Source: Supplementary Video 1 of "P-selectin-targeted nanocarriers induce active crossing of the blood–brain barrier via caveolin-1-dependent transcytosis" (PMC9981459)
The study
The authors test whether drug-carrying nanoparticles coated with fucoidan, a polysaccharide chosen because it binds the adhesion protein P-selectin, can be used to deliver drugs to medulloblastoma, a brain tumour, and how such particles interact with the endothelial cells that line brain blood vessels. They use mouse tumour models and cultured cells.

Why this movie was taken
To follow particles and two proteins together in living cells. The cells are cultured mouse brain endothelial cells (bEnd.3) stably expressing GFP-tagged P-selectin (green) and mCherry-tagged caveolin-1, a main component of caveolae (red). They are given gold-core fucoidan nanoparticles loaded with an infrared dye; these are presumably the blue signal, though the available text does not give the colour key. Live confocal time lapse, single merged panel. Scale bar 10 µm. Frame interval and total duration are not stated, and no clock is visible in the frames supplied.

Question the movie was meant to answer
Where are the nanoparticles relative to P-selectin and caveolin-1 in living endothelial cells, and does this change over time?

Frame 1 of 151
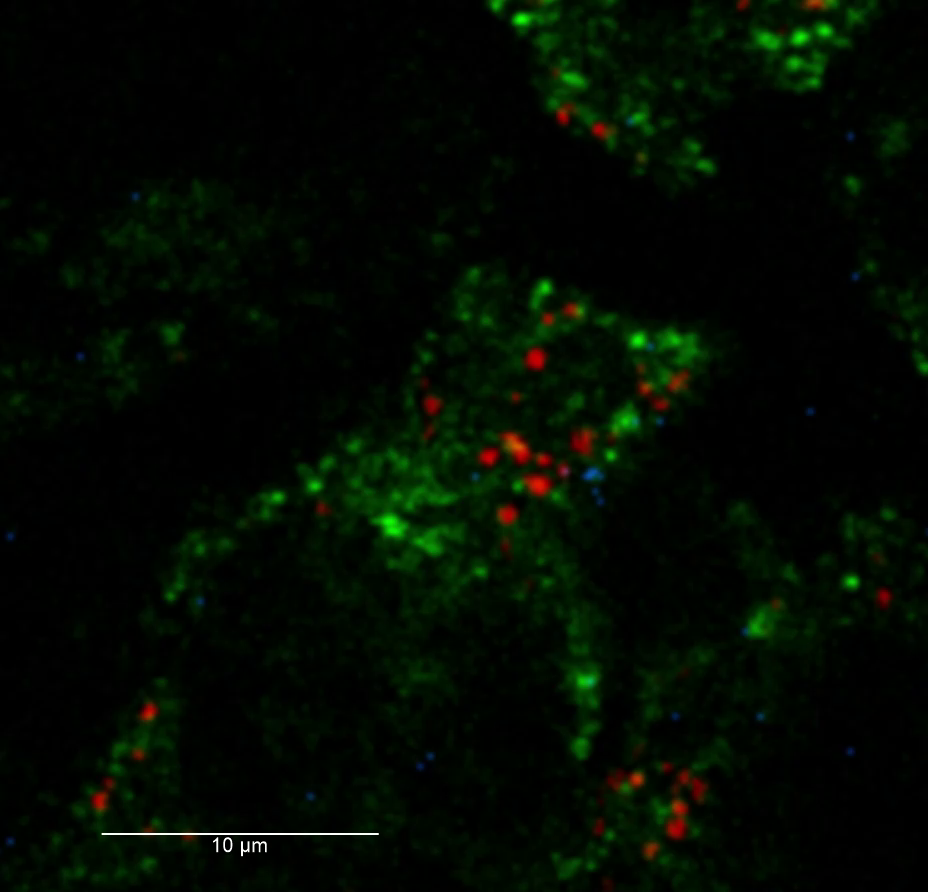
These brain endothelial cells carry the parts of a possible uptake route: a receptor, P-selectin-GFP, and a caveolar coat protein, caveolin-1-mCherry. In endothelium generally, P-selectin is stored in secretory granules, reaches the surface on activation to capture leukocytes, and is then internalised. Caveolin-1 shapes roughly 70 nm membrane pits that can bud inward, although brain endothelium normally keeps this traffic low. Fucoidan on the particles should engage P-selectin; the experiment asks whether bound particles then associate with caveolin-1.

At the start, the two proteins occupy largely separate compartments. P-selectin forms a fine granular network with brighter patches at cell margins, and it thins over a rounded area below the central cell body that is probably a nucleus. Caveolin-1 sits in discrete spots, several over half a micrometre wide, too large for single caveolae and so probably clusters or endosomes, perhaps enlarged by overexpression. A few spots overlap P-selectin.

Particles, assuming the third signal is the dye, are already present. A small group lies beside the caveolin-1 cluster, one particle overlaps a caveolin-1 spot, and others touch P-selectin patches. Isolated specks in dark areas may be free particles or detector noise. One optical plane cannot distinguish bound from internalised particles.

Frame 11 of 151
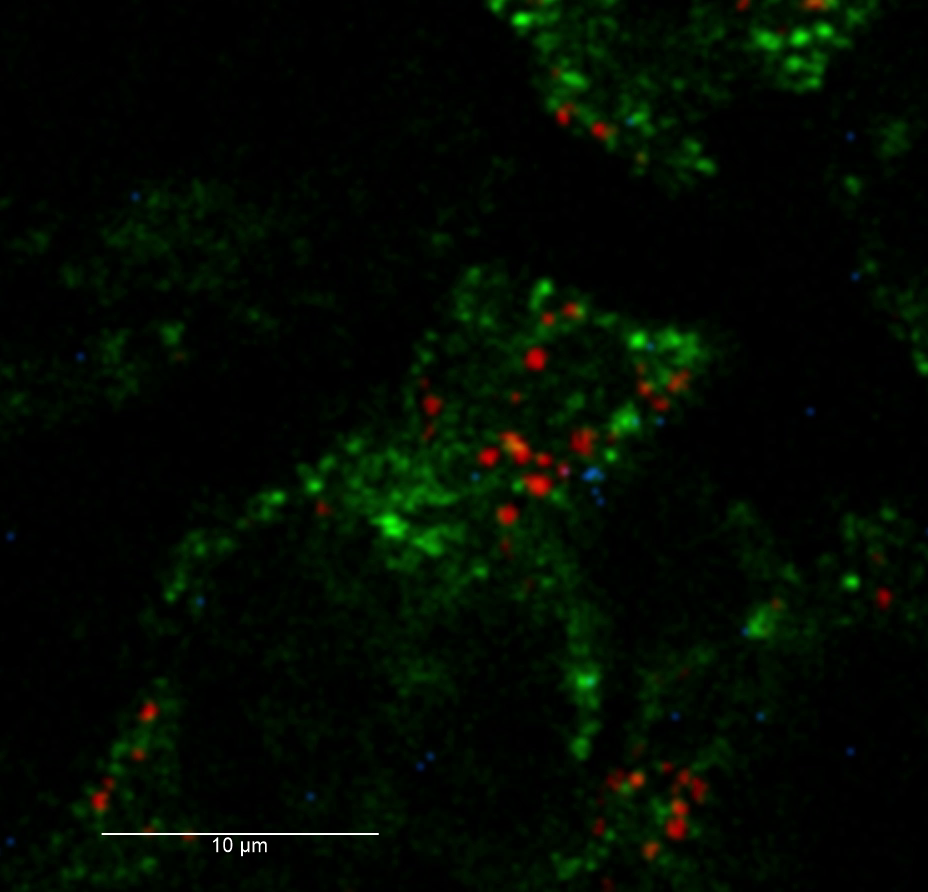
The cells show no detectable trafficking over this interval: P-selectin patches, caveolin-1 spots and particles all keep their positions, shapes and brightness, and the particle group beside the caveolin-1 cluster neither joins nor leaves it.

This should not be read as arrested transport. Even the faintest P-selectin grain and the isolated specks outside the cells repeat unchanged. In living endothelium vesicles jitter, freely diffusing particles of nanometre size move micrometres within about a second, and detector noise differs between exposures. The likeliest explanation is that one exposure is held over these movie frames, so little or no biological time has passed. For the same reason, the specks' persistence cannot yet tell particles stuck to the substrate from noise, and the particle overlapping caveolin-1 remains a single observation of proximity, not evidence of a stable association.

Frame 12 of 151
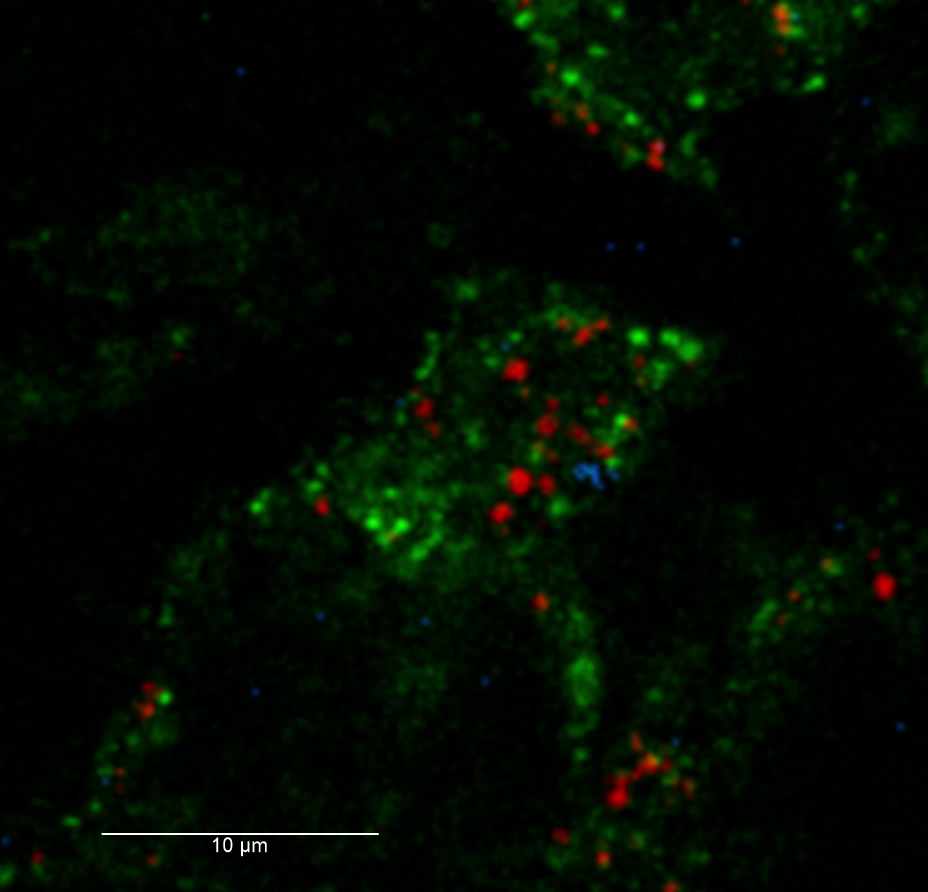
The endothelial cells now show active membrane traffic. Many P-selectin grains have rearranged while the brighter patches at the cell margin persist, and the largest caveolin-1 bodies probably correspond to those seen before, displaced by about half a micrometre. Smaller caveolin-1 spots have changed so much that individual paths cannot be followed. Such mixing fits vesicles and endosomes being carried on the cytoskeleton or moving through the focal plane. This abrupt change supports the idea that one exposure was held earlier.

The particle group stays beside the caveolin-1 bodies and P-selectin, its centre moving less than 0.2 µm, but now spans a branched area about 1.5 µm long and more than twice as large as before. It is probably tethered or enclosed, having gained particles or come more fully into focus. The isolated specks do not recur in place, which argues against particles stuck to the substrate and leaves drifting particles or noise. The earlier particle–caveolin-1 overlap is gone; another appears in the upper cell, so these contacts may be transient or coincidental.

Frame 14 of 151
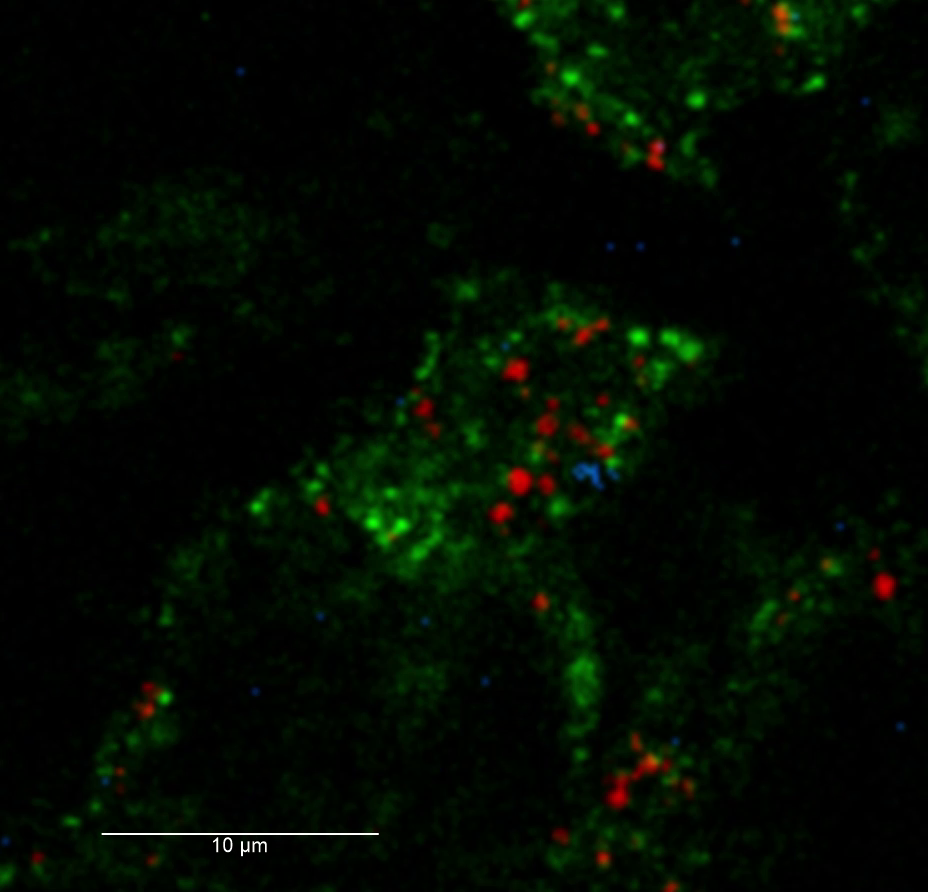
The endothelial cells show no new traffic here: P-selectin grains, caveolin-1 bodies and the branched particle group all match the previous frame. Even the isolated specks outside the cells, which changed completely at the last step, stay in place, so this is almost certainly the same exposure held again rather than a pause in transport.

The wider particle group and the particle–caveolin-1 contact in the upper cell therefore gain no support as lasting states. So far the evidence amounts to two distinct moments. In both, the main particle group lies close to P-selectin and caveolin-1 bodies without clearly merging with the caveolin-1 signal. Whether that group is held at the surface or inside a compartment remains open until the next real time step.

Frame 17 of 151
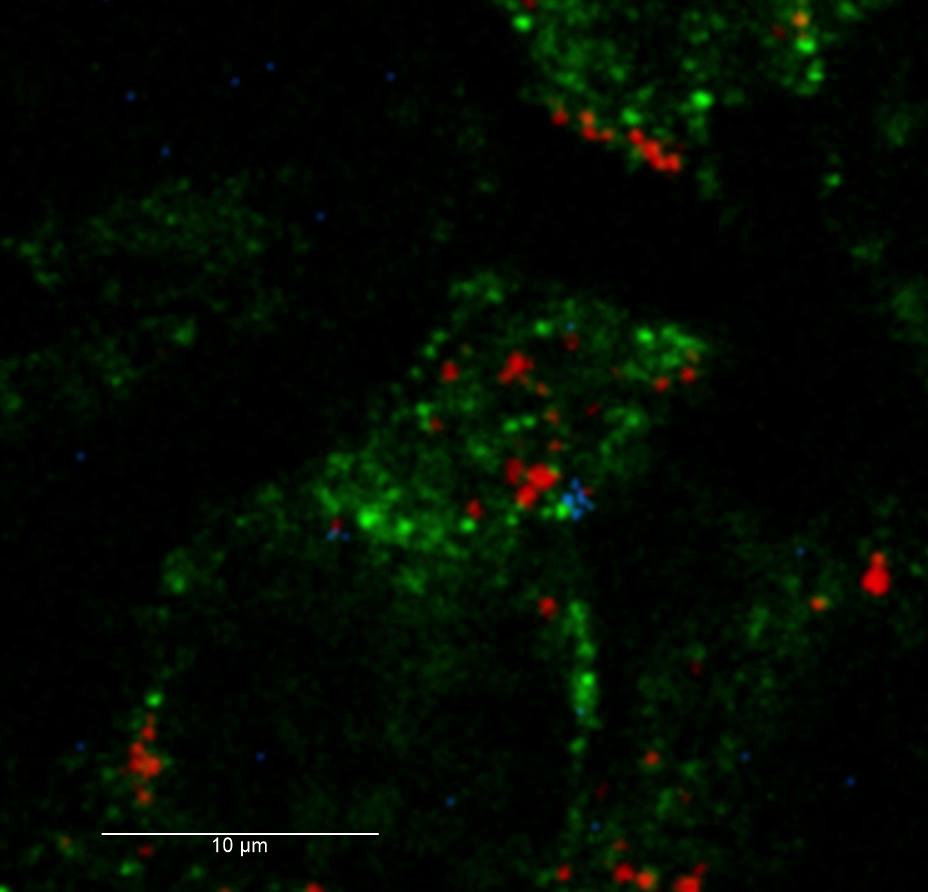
Membrane traffic resumes in a third distinct exposure, and a compact particle group again lies in the same part of the central endothelial cell, close to both proteins. It sits about 1 µm nearer the lower cell edge and has changed outline, which favours tethered or enclosed particles over free ones, although its path was not seen and different particles may have come into focus. It now abuts a bright P-selectin patch, and a small caveolin-1 spot touches its rim. The large caveolin-1 bodies nearby have drawn together, probably by clustering or fusing, yet remain mostly separate from the particles.

A second, smaller particle group appears beside a caveolin-1 spot at the cell's opposite margin, by new binding or by entering the focal plane. In the upper cell, caveolin-1 spots now line the edge more continuously, but the particle contact there is gone, so that overlap was brief, coincidental or left the plane. Isolated specks again fail to recur. Proximity to both proteins is holding; uptake through caveolae is not shown.

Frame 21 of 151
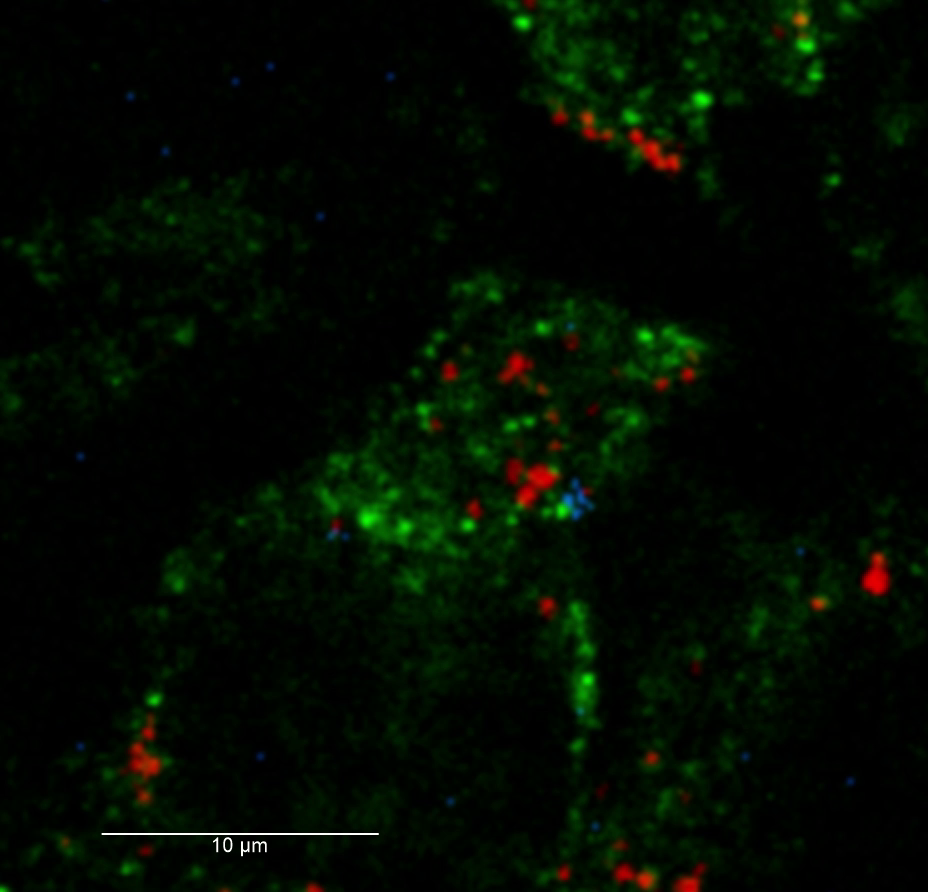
The endothelial cells show no new traffic over this interval. P-selectin grains, caveolin-1 bodies, both particle groups and even the isolated specks outside the cells all match the previous frame, so the third exposure is almost certainly still being held, and the stillness says nothing about how long the particles stay put.

The main group's contact with a P-selectin patch, and the smaller group's contact with a caveolin-1 spot at the opposite margin, therefore each still rest on a single moment. Three separate exposures show a particle group in the same region near both proteins, but its path between them was not seen, and different particles could have been in focus each time.

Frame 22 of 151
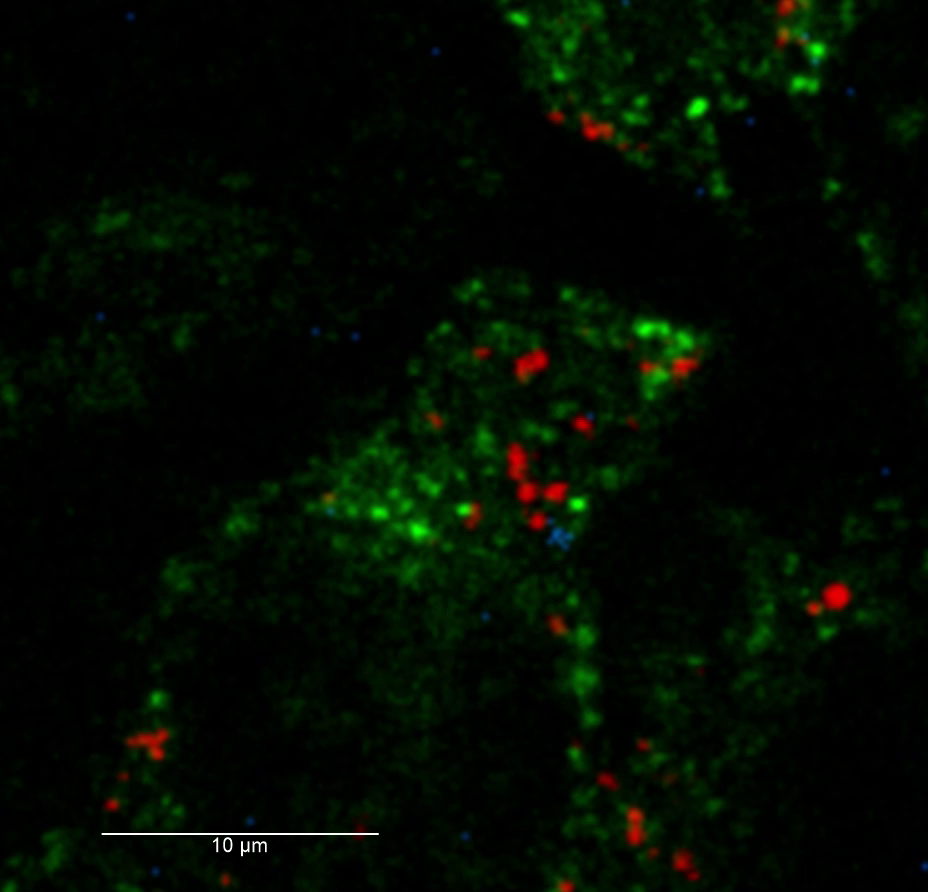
Endothelial traffic advances to a fourth distinct exposure, and the particles' neighbours change. The main group remains compact, about 1 µm across, but lies roughly 1.4 µm further toward the lower cell edge. A bright P-selectin spot, perhaps the one it abutted before, is now about 1 µm away, while a caveolin-1 body touches the group's rim. If these are the same structures, the particles have separated from that P-selectin pool, or the P-selectin has moved on; a handover to caveolin-1 is only a guess, since the signals touch without merging.

The caveolin-1 bodies that had drawn together are now four separate ones, so the earlier gathering was more likely reversible clustering than fusion. At the opposite margin only a faint particle trace remains, still beside a caveolin-1 spot; the rest has detached or left focus. Specks again fail to recur. Persistent proximity, rather than uptake, remains the supported reading.

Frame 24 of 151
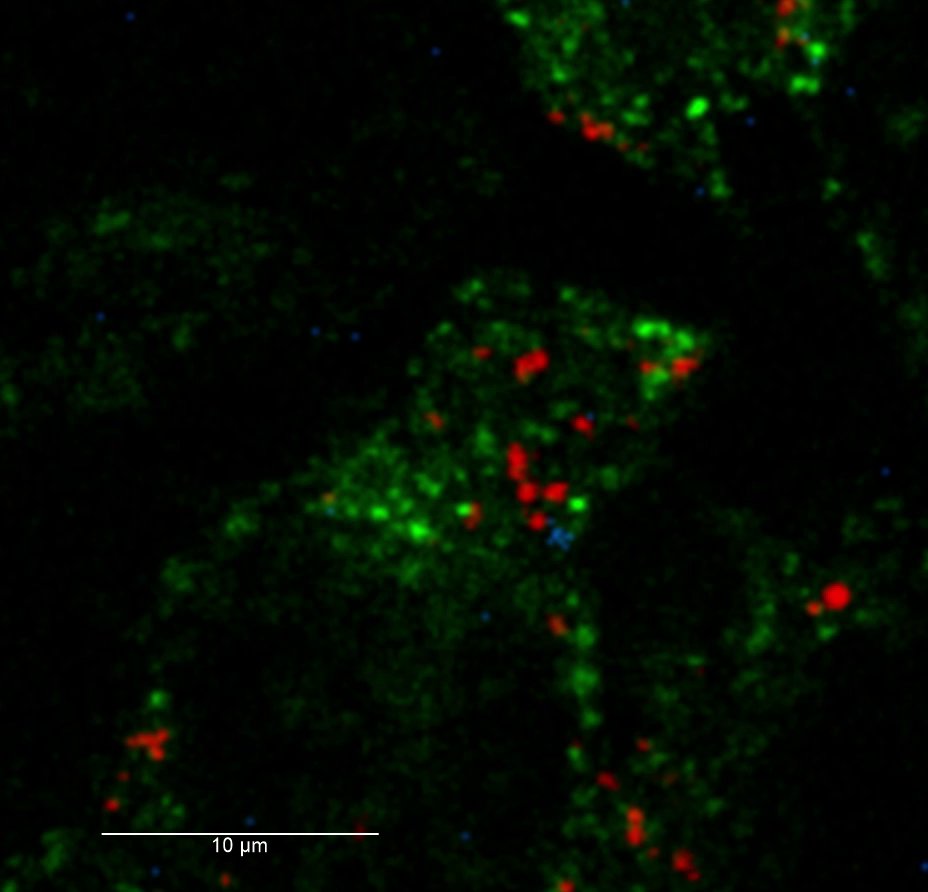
The endothelial cells show no detectable new traffic: P-selectin grains, caveolin-1 bodies, the main particle group and even the isolated specks outside the cells all keep their positions. This is almost certainly the fourth exposure still being held, so the main group's contact with a caveolin-1 body remains a single observation and says nothing about how long they stay together.

The held view does show smaller contacts: a speck-sized particle signal touches a caveolin-1 spot in the central cell body, and faint signal lies near P-selectin and caveolin-1 in the upper cell. Similar specks occur where there are no cells, so chance overlap or noise could explain these. The compact main group is stronger evidence for cell-associated particles, because a comparable group has appeared in the same region in all four exposures. Its signal still does not merge with either protein, leaving surface attachment and internalisation equally open.

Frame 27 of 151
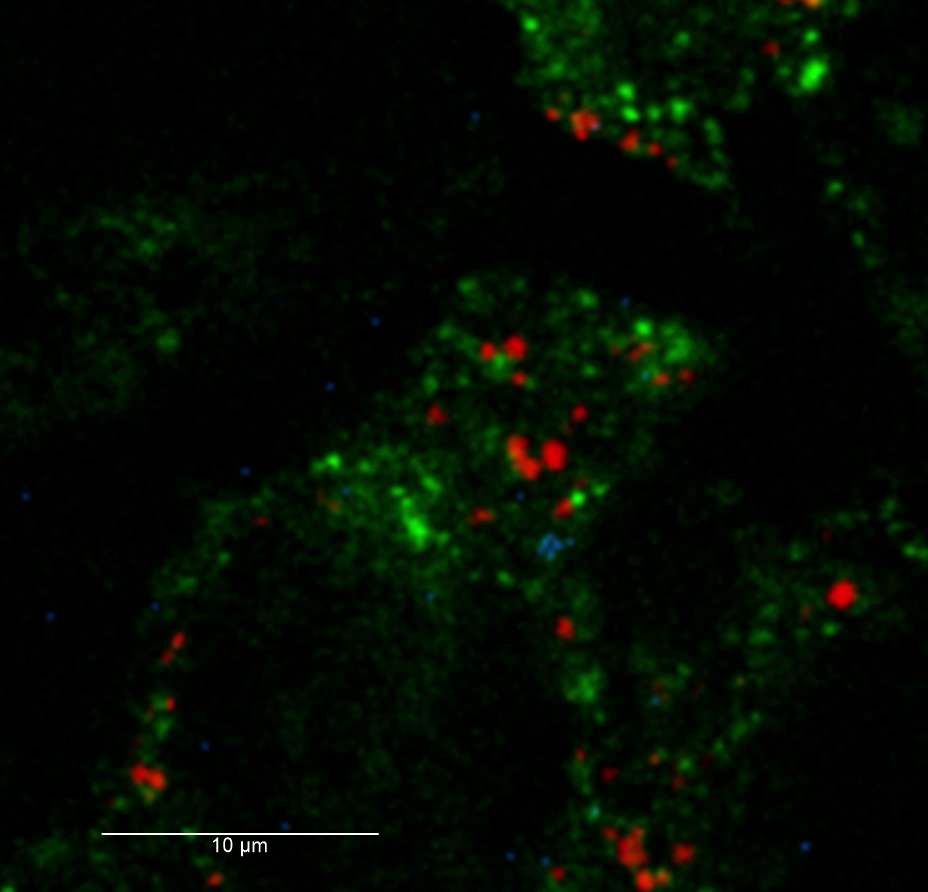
Endothelial traffic advances to a fifth distinct exposure, and here the caveolin-1 bodies and the main particle group part ways. The compact group shifts only about 0.5 µm, while the caveolin-1 body that touched its rim is gone from that contact; the nearest caveolin-1 spot is now over 1 µm away, beside the bright P-selectin spot, which has barely moved. Other caveolin-1 bodies gather farther into the cell. This weakens the handover I suggested earlier: the particles probably do not share a compartment with these bodies, although a dim or out-of-plane caveolin-1 coat cannot be excluded.

Elsewhere, P-selectin at the central cell's pointed end has broken into dimmer patches, with a particle-sized signal among them, and another overlaps caveolin-1 at the upper cell's edge. Such specks again change position between exposures, so these may be chance contacts. The main group's persistence now suggests local retention, at the surface or inside, rather than sustained association with caveolin-1.

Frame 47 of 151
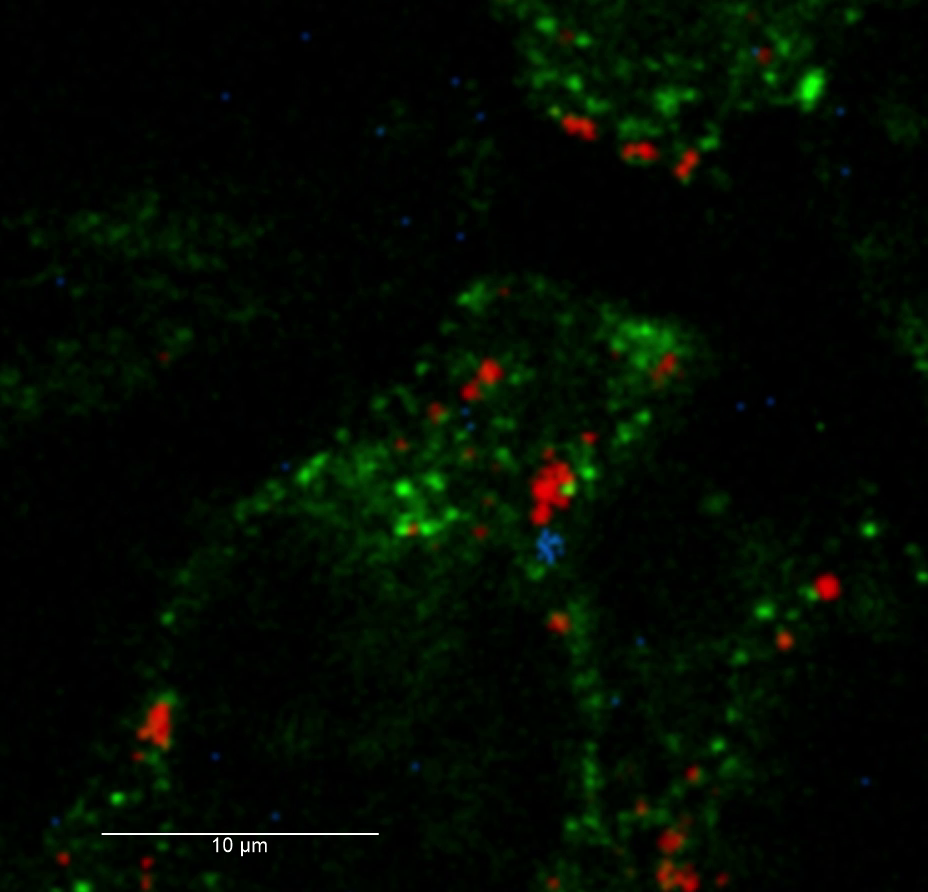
Caveolin-1 bodies in the central endothelial cell gather into one lobed cluster that approaches the particles over three new exposures. Several lobes remain distinguishable, so clustering of endosome-like bodies, probably by transport along microtubules, fits better than complete fusion. The cluster's leading lobe ends just short of the particle group, so the separation I reported last time was temporary.

The particles themselves barely move. Their group weakens, returns compact and bright, then loosens into a granular patch at nearly the same site. Focal drift or rearrangement explains this better than repeated loss and gain, and supports local retention at the surface or in a slow compartment.

P-selectin now overlaps the cluster's rim, and another overlap with caveolin-1 recurs within the cell's P-selectin-rich area, so the two proteins may meet in some compartments. The main particle group merges with neither, apart from a P-selectin grain just beside it; uptake through caveolae remains unproven.

